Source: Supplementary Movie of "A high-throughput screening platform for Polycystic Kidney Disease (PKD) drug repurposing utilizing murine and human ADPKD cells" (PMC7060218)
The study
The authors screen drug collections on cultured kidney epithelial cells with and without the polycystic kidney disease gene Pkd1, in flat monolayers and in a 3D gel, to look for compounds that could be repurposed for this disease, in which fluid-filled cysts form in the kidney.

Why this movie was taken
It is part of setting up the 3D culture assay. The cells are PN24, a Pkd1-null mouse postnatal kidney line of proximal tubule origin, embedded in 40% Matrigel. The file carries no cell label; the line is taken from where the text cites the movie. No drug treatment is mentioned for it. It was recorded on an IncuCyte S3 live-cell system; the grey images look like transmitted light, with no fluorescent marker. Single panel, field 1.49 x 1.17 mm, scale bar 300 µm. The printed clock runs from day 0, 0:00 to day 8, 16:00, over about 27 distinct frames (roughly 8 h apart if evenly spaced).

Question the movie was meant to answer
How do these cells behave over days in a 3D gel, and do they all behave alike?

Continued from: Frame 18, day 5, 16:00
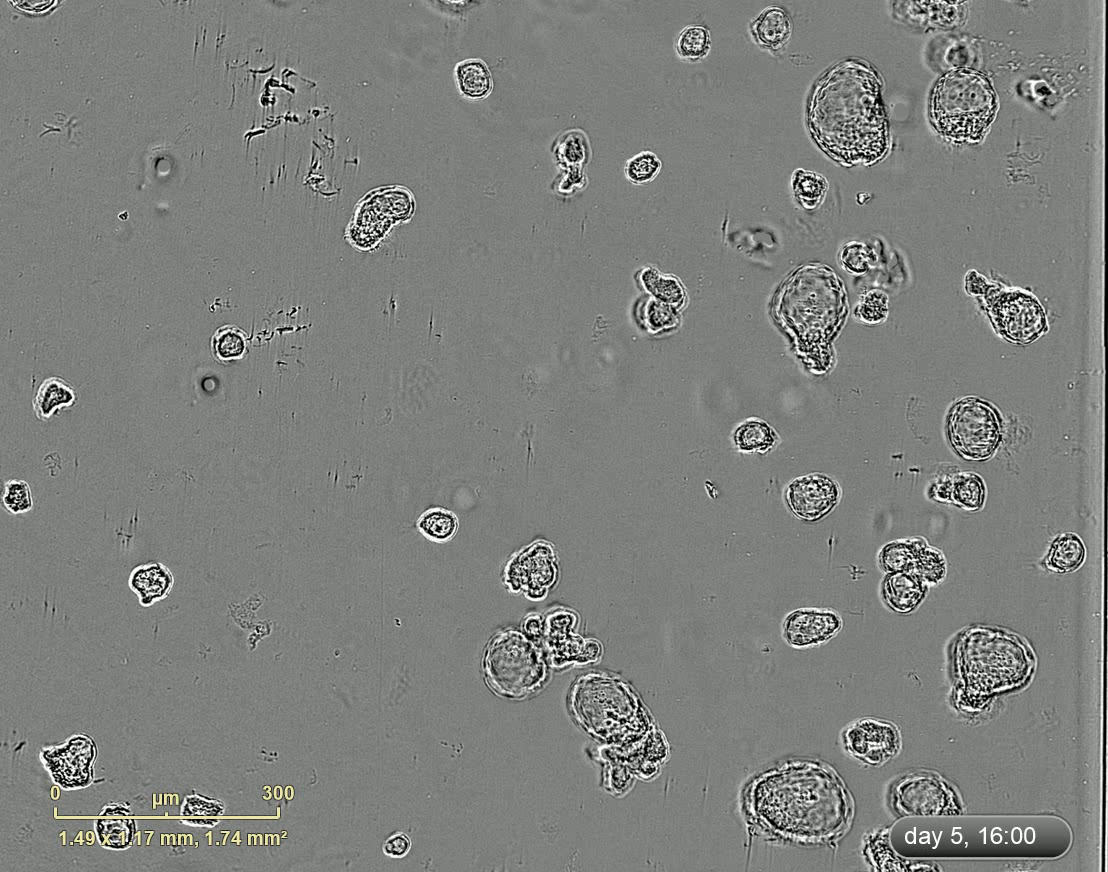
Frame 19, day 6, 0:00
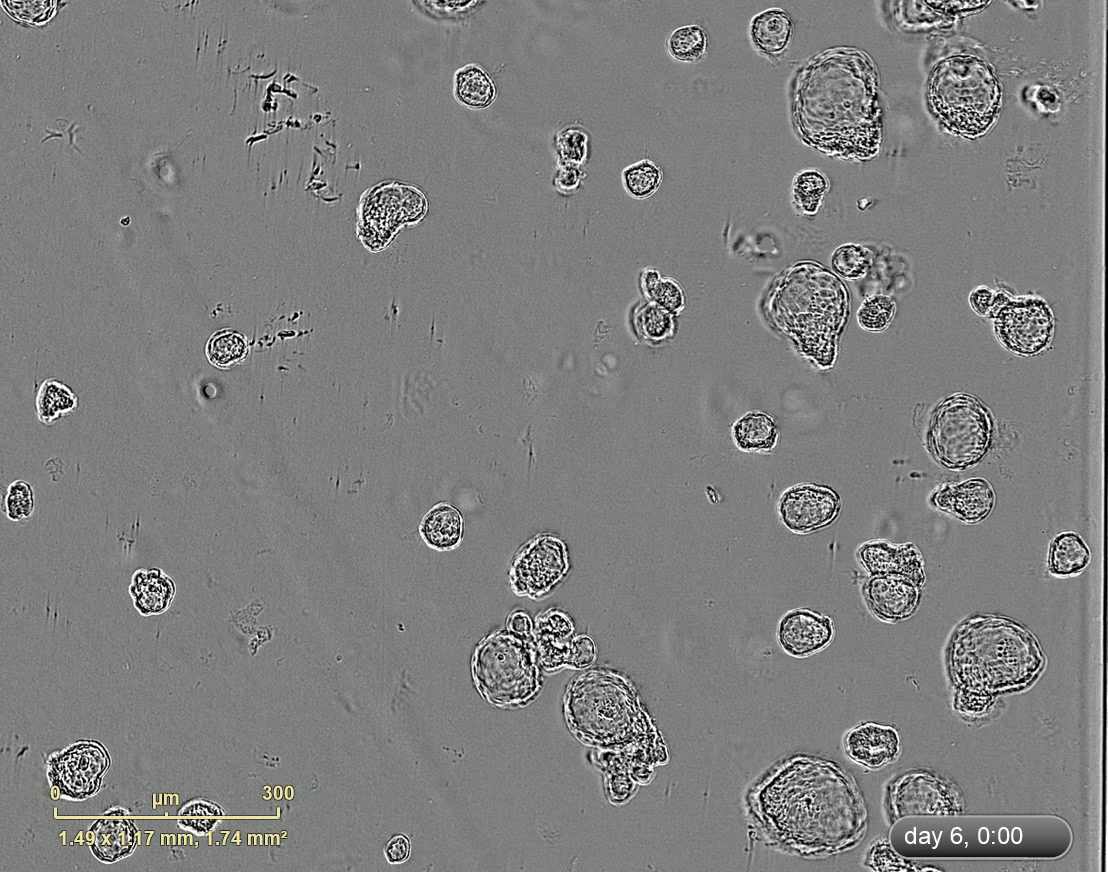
The epithelial structures keep inflating, and many smooth over their irregularities, as expected if cells spread into a continuous sheet around fluid. The spheroid with the double contour grows from about 77 × 85 to 87 × 104 µm. In the large cystic structure followed before, the granular neck becomes a tapered end continuous with the body, now about 115 µm wide, and a mosaic of cell outlines runs from one into the other. Its granular cells are therefore probably being drawn into the wall, though rotation could contribute.

Joined groups rearrange too. In the three-lobed cluster, two granular lobes blend while the third widens from about 58 to 74 µm but keeps a flattened seam. A nearby pair becomes pear-shaped. Fusion is incomplete, however: stalked buds and bead-like clusters persist.

Several small spheroids now widen or round up, one from about 71 to 82 µm, and one angular founder becomes smooth, so some slow growers were delayed. Others remain small or triangular.

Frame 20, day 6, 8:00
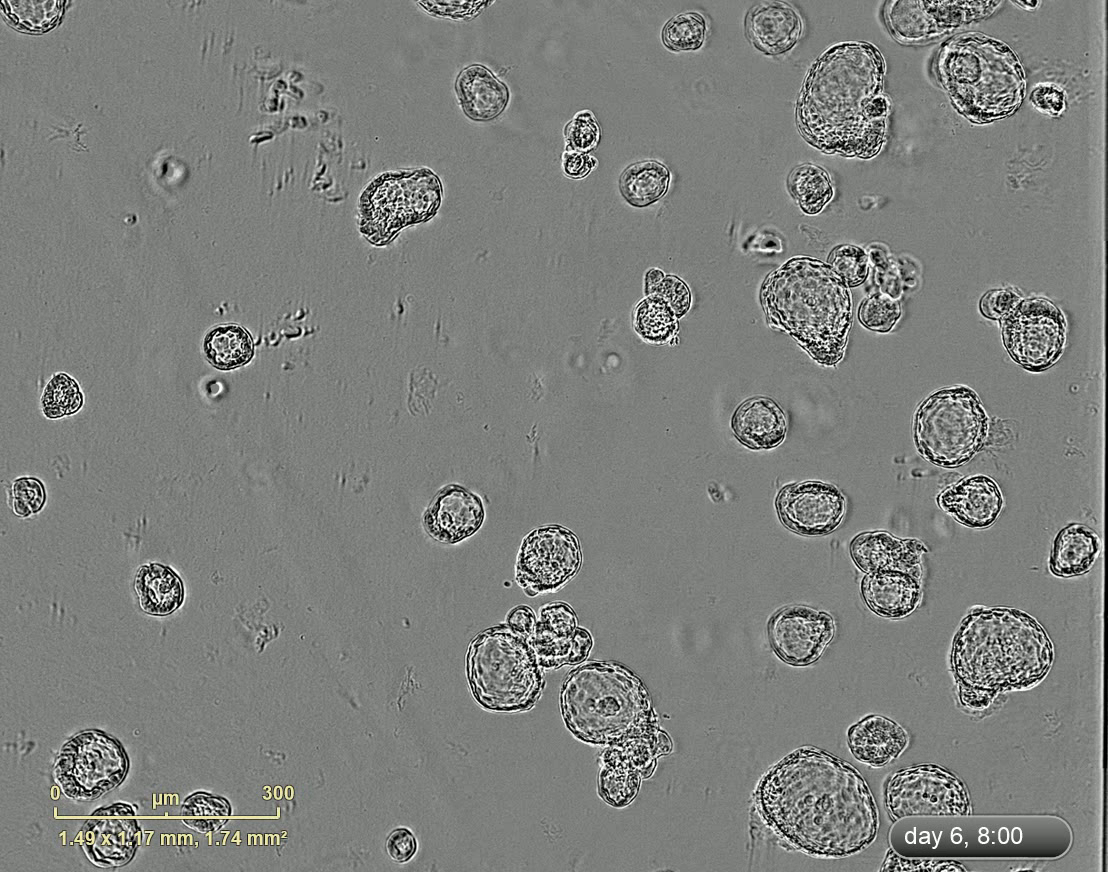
The smaller epithelial structures now do what the large ones did earlier: they round up, enlarge and show a pale interior inside a darker rim, as expected if cells are organising into a wall around a lumen. One angular spheroid goes from about 60 to 73 µm and gains this double contour, and a five-cornered one becomes an oval of about 65 µm. The triangular founder also rounds. Rising fluid pressure and tension in the sheet could erase corners, with division supplying cells. A focal shift alters every rim, so it may exaggerate both growth and contrast.

The wall-like rim is uneven: one oval has a dark crescent on one side, perhaps where cells remain stacked.

The large cystic structures expand less in proportion, the tapered one from about 119 to 125 µm, consistent with slower inflation. The pear-shaped pair's neck fills out, and a bead between a bud and its larger partner is no longer distinct, suggesting incorporation or overlap. The three-lobed cluster keeps its seam, so coalescence remains selective.

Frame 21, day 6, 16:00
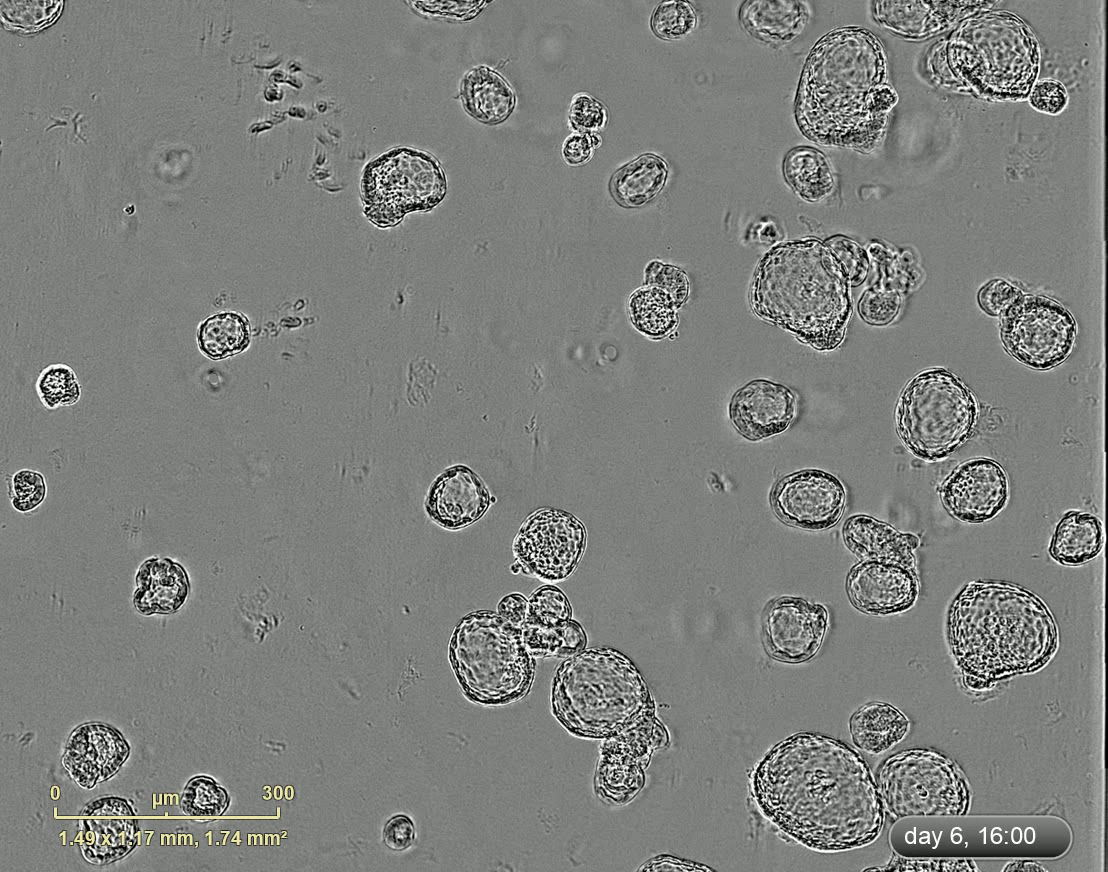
The cysts keep inflating, and some take in granular cell masses on their flanks as they do. A teardrop-shaped spheroid loses its knob and becomes nearly round, its height going from about 69 to 85 µm, with a mosaic of small cell outlines where the knob had been. In the cyst that grew from the two-lobed clump, the granular bud shrinks to a small knob against the wall as the body widens from about 136 to 147 µm. Luminal pressure probably stretches the sheet while stacked cells move into it, delaying thinning of the wall; rotation could contribute. One large oval cyst does the opposite, its flank carrying a round granular knob that stands out more than 8 h earlier.

The tapered cyst also widens, from about 125 to 134 µm, so the slowing I noted was not a plateau.

Contact still does not guarantee merging. The two largest neighbours grow until they touch, yet both keep complete outlines, and the three-lobed cluster keeps its seam as its pale lobe widens to about 95 µm.

A granular spheroid near them and the tiniest founders barely grow, and one small spheroid develops a deep cleft, so founders still differ.

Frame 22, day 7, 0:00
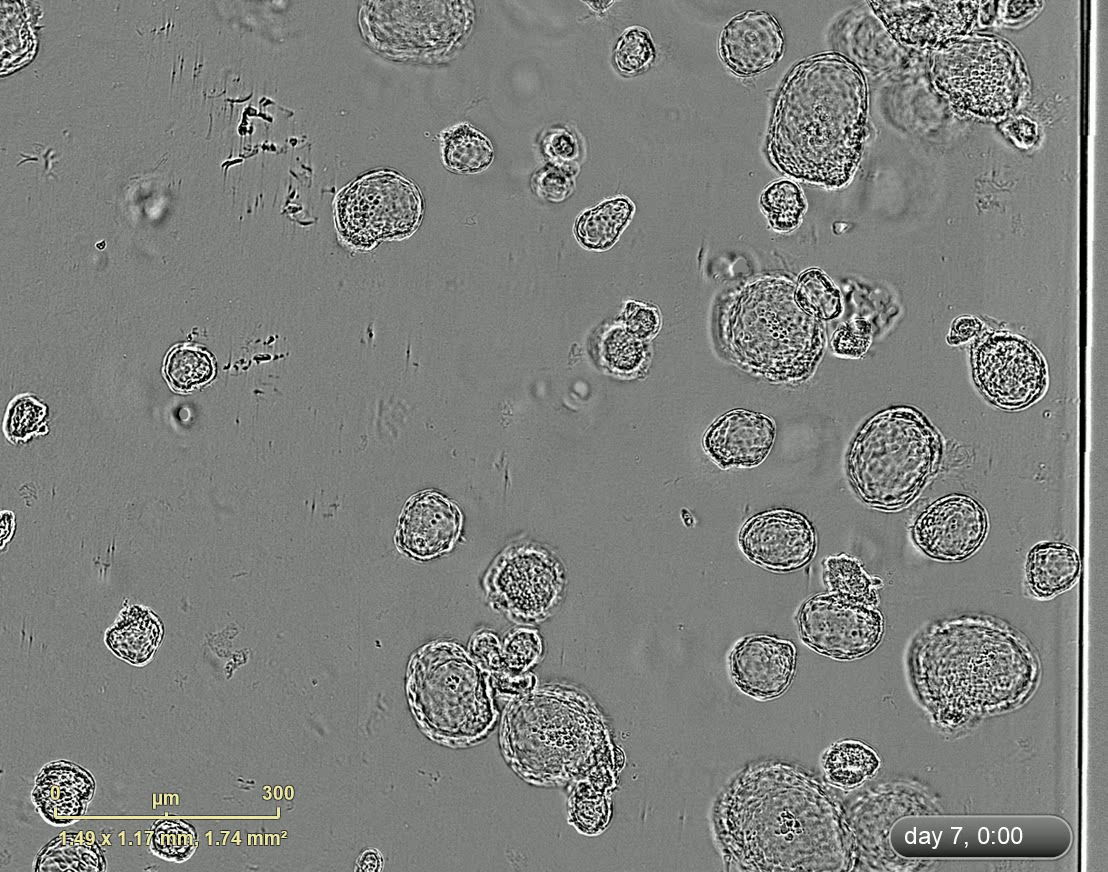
The growing cysts keep incorporating their granular appendages while they inflate. The tapered cyst loses its granular point and becomes nearly round, the flank knob of the large oval cyst no longer stands out, and the indented spheroid fills in its notch. In the three-lobed cluster, the pale lobe widens from about 95 to 118 µm while the granular lobe above it shrinks, which suggests that cells pass into the wall despite the persistent seam. Still, the small knob on the former two-lobed cyst protrudes, so incorporation is uneven.

Inflation continues without appendages too: the round spheroid with the double contour grows from about 109 × 125 to 125 × 143 µm, roughly 1.5-fold in volume, and its wall shows broad cell outlines. Continued fluid secretion with cell stretching or division could explain this.

Several small structures instead look reduced or misshapen. One oval becomes pear-shaped, another gains a waist, and a stalked bud shrinks. Fluid leakage, contraction or cell loss are possible, but a focal shift alters outlines, so true collapse is unproven.

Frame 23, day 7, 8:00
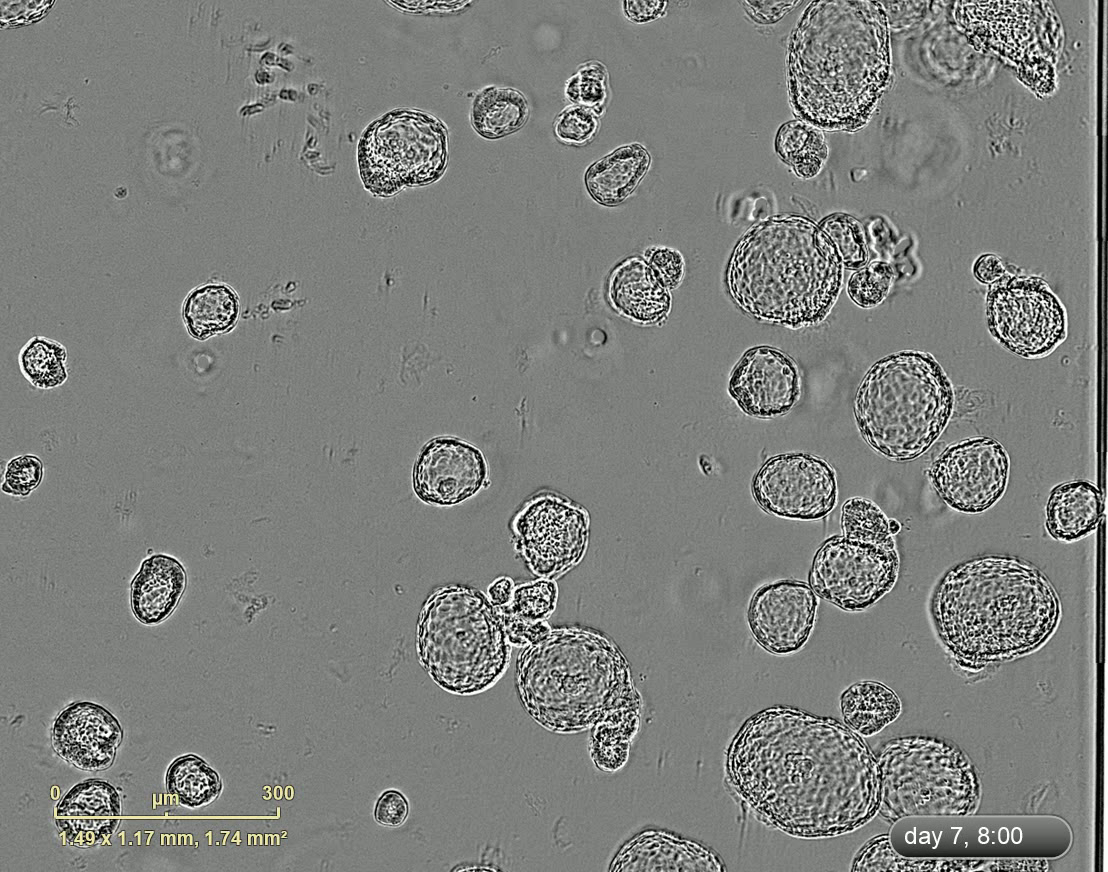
Smaller structures now catch up: their walls smooth, corners fill and pale interiors widen, as expected if fluid pressure is stretching a sheet of cells that continues to divide. One flattened spheroid goes from about 80 to 98 µm in its short dimension, leaving one granular corner. The small structure under the large oval cyst inflates a pale lobe beside a remaining knob. The waisted spheroid and another that looked reduced are full, smooth ovals again, so their change was probably focal or reversible, not collapse; the pear-shaped one keeps its taper.

Granular appendages continue to be taken in. The knob on the former two-lobed cyst flattens to a low cap, and a small body touching another large cyst becomes its tapered end. Yet the three-lobed cluster keeps its seam, and the two largest cysts press together with both outlines intact.

The large cysts gain only a few percent in width, and sharper focus on their walls makes even that uncertain. The tiniest founders remain small and granular.

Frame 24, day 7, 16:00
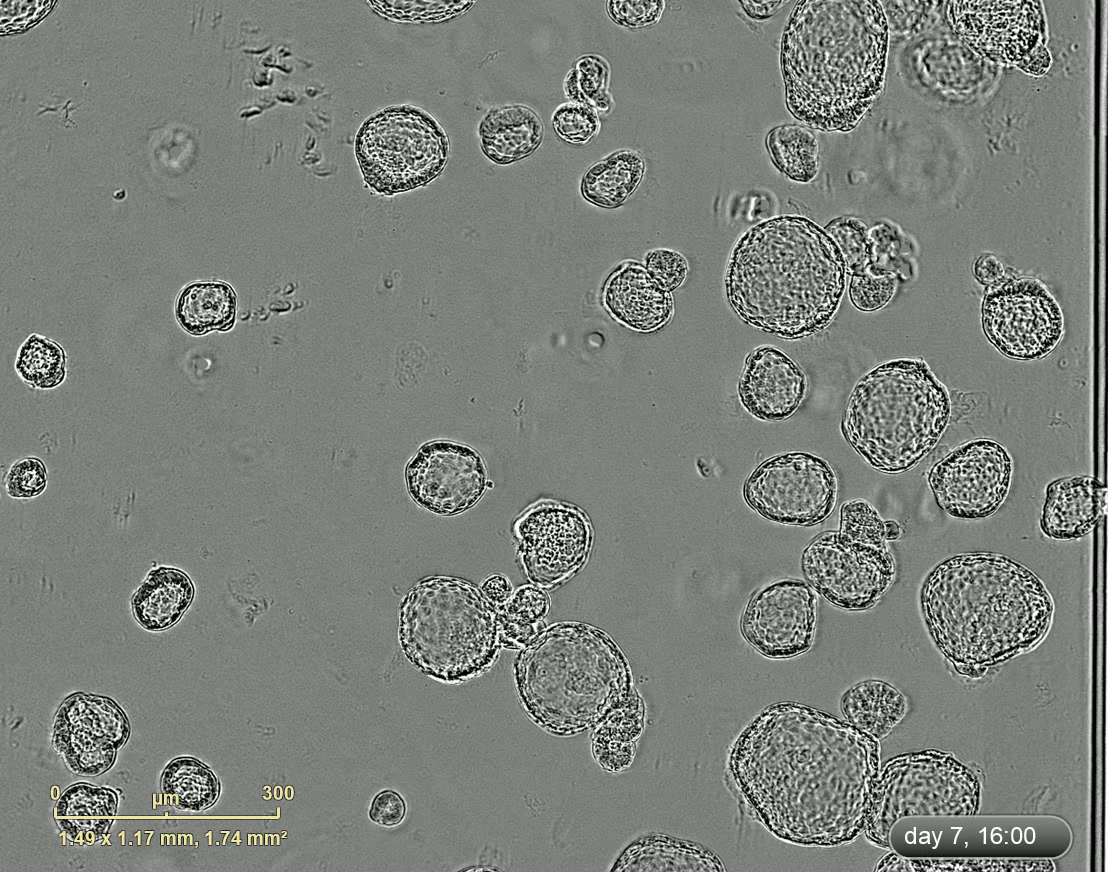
The cysts still inflate, but their walls no longer yield evenly. The large cyst below the round one grows from about 133 × 145 to 145 × 153 µm, yet gains corners and a small peak, and the former two-lobed cyst draws toward its knob, becoming nearly triangular. Thick patches of stacked cells, actomyosin tension or attachment to the gel could hold parts of the sheet back while fluid pushes out the rest. Elsewhere pressure appears to win: the oval cyst near the centre rounds up to about 134 × 140 µm, and a smaller one widens from about 97 to 107 µm.

Under the large oval cyst, the pale lobe and knob form one indented body, suggesting incorporation. The reverse occurs too: a small spheroid becomes two-lobed, and the tapered end of another large cyst is a distinct knob again, so the merging I described there was incomplete or partly overlap.

The three-lobed cluster keeps its seam, and the tiniest founders barely change.

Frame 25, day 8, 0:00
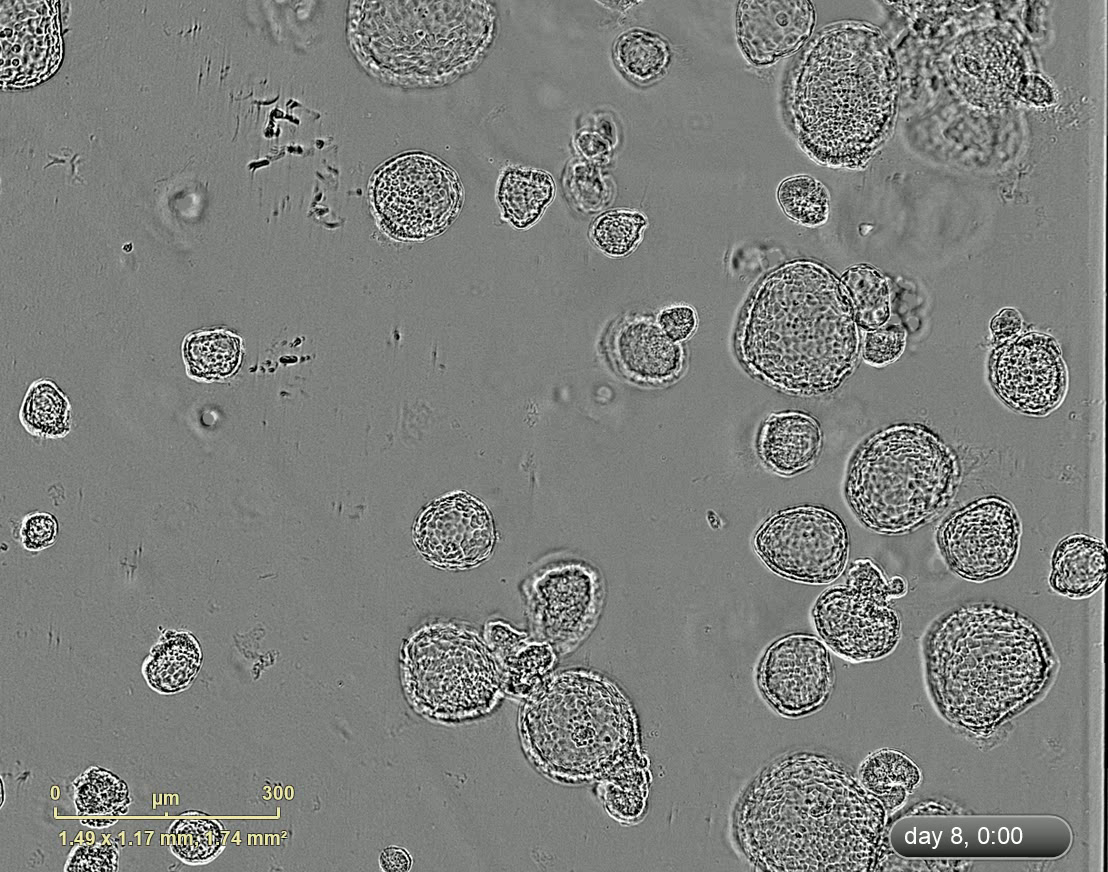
Enlargement now nearly stalls, and some small structures compact. Most bodies that can be outlined cleanly stay within about 5% of their width; the clearest exception, the big round cyst, goes from about 160 × 166 to 166 × 182 µm, partly exaggerated by a softer focus on its rim. The cyst below it loses most of its peak and rounds to about 150 µm, as if pressure overcame that local restraint. The near-triangular cyst scarcely widens and keeps a corner, so its restraint persists. Slower secretion, leakage or a stiffer wall could each explain the stall.

The two-lobed spheroid I described contracts from about 100 × 112 to 77 × 83 µm and becomes one granular body, while several pale ovals turn angular and granular. Fluid leakage, actomyosin contraction or cell loss could explain this. A new focal plane accounts for some of the texture, and similar reductions reversed earlier, so lasting collapse is unproven.

That plane also shows small, closely packed cell outlines across many cysts, supporting a continuous epithelial wall. Remodelling remains selective: the beaded appendage on one cyst shortens against its wall, whereas a round neighbour of the largest cyst acquires a cleft.

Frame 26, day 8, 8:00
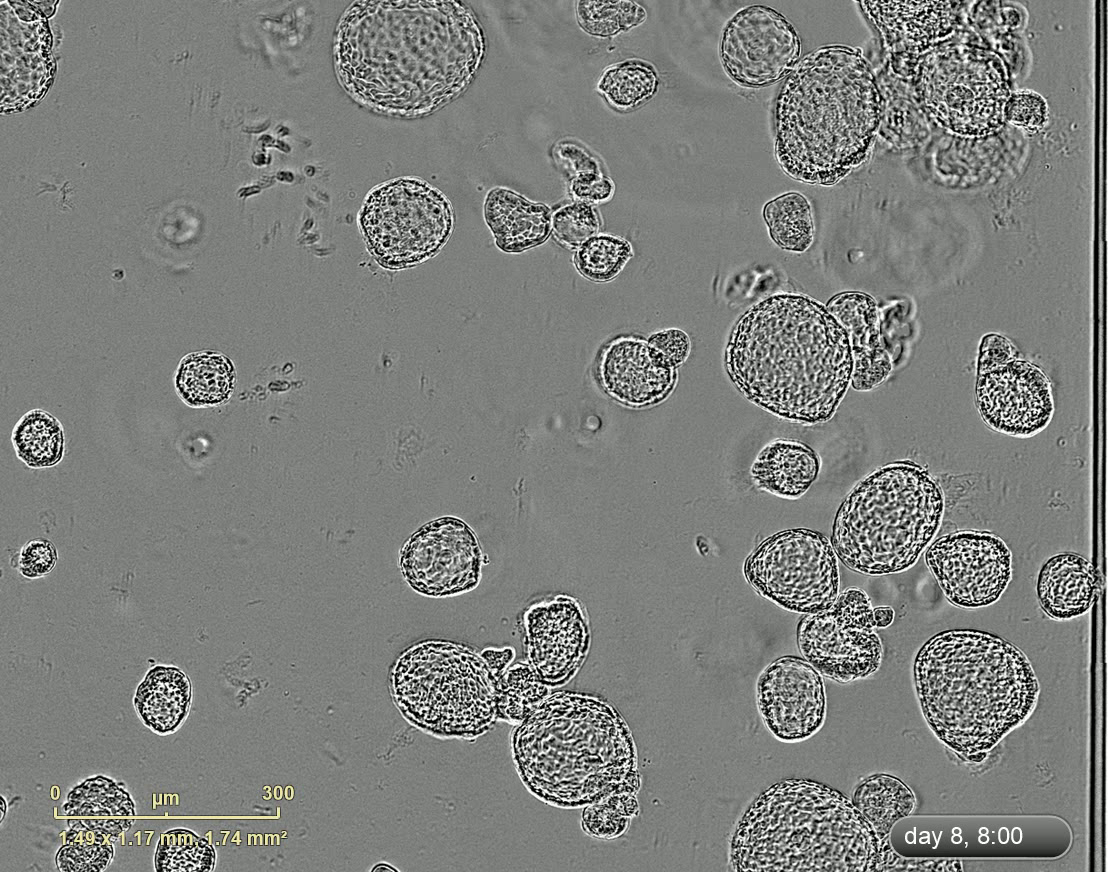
The large cysts now reshape and press against their neighbours more than they inflate. The biggest stay roughly the same width; the big round one gains a blunt corner at about 170 × 175 µm, and the one below it becomes an oval wedged between its neighbours. Slower secretion, leakage, or local tension in the wall could explain this. Swelling has not stopped everywhere: one cyst in the central cluster widens from about 134 to 146 µm, and the spheroid that contracted 8 h ago is back near 95 µm, so that was not a lasting collapse.

Contacts broaden through growth, adhesion or both. Two round bodies beside the big round cyst flatten into a strip along its wall. Elsewhere, a stalked round bud becomes a broad-based cap on its partner. Boundaries remain visible, so lumens need not have joined. A spheroid turns pear-shaped and meets a neighbour that moved about 20 µm relative to it, completing a chain.

The cleft I reported beside the largest cyst is no longer evident, so it was transient or focal. The near-triangular cyst becomes a teardrop with a dark granular tip, perhaps where stacked cells resist stretching. Several small spheroids remain compact and granular.

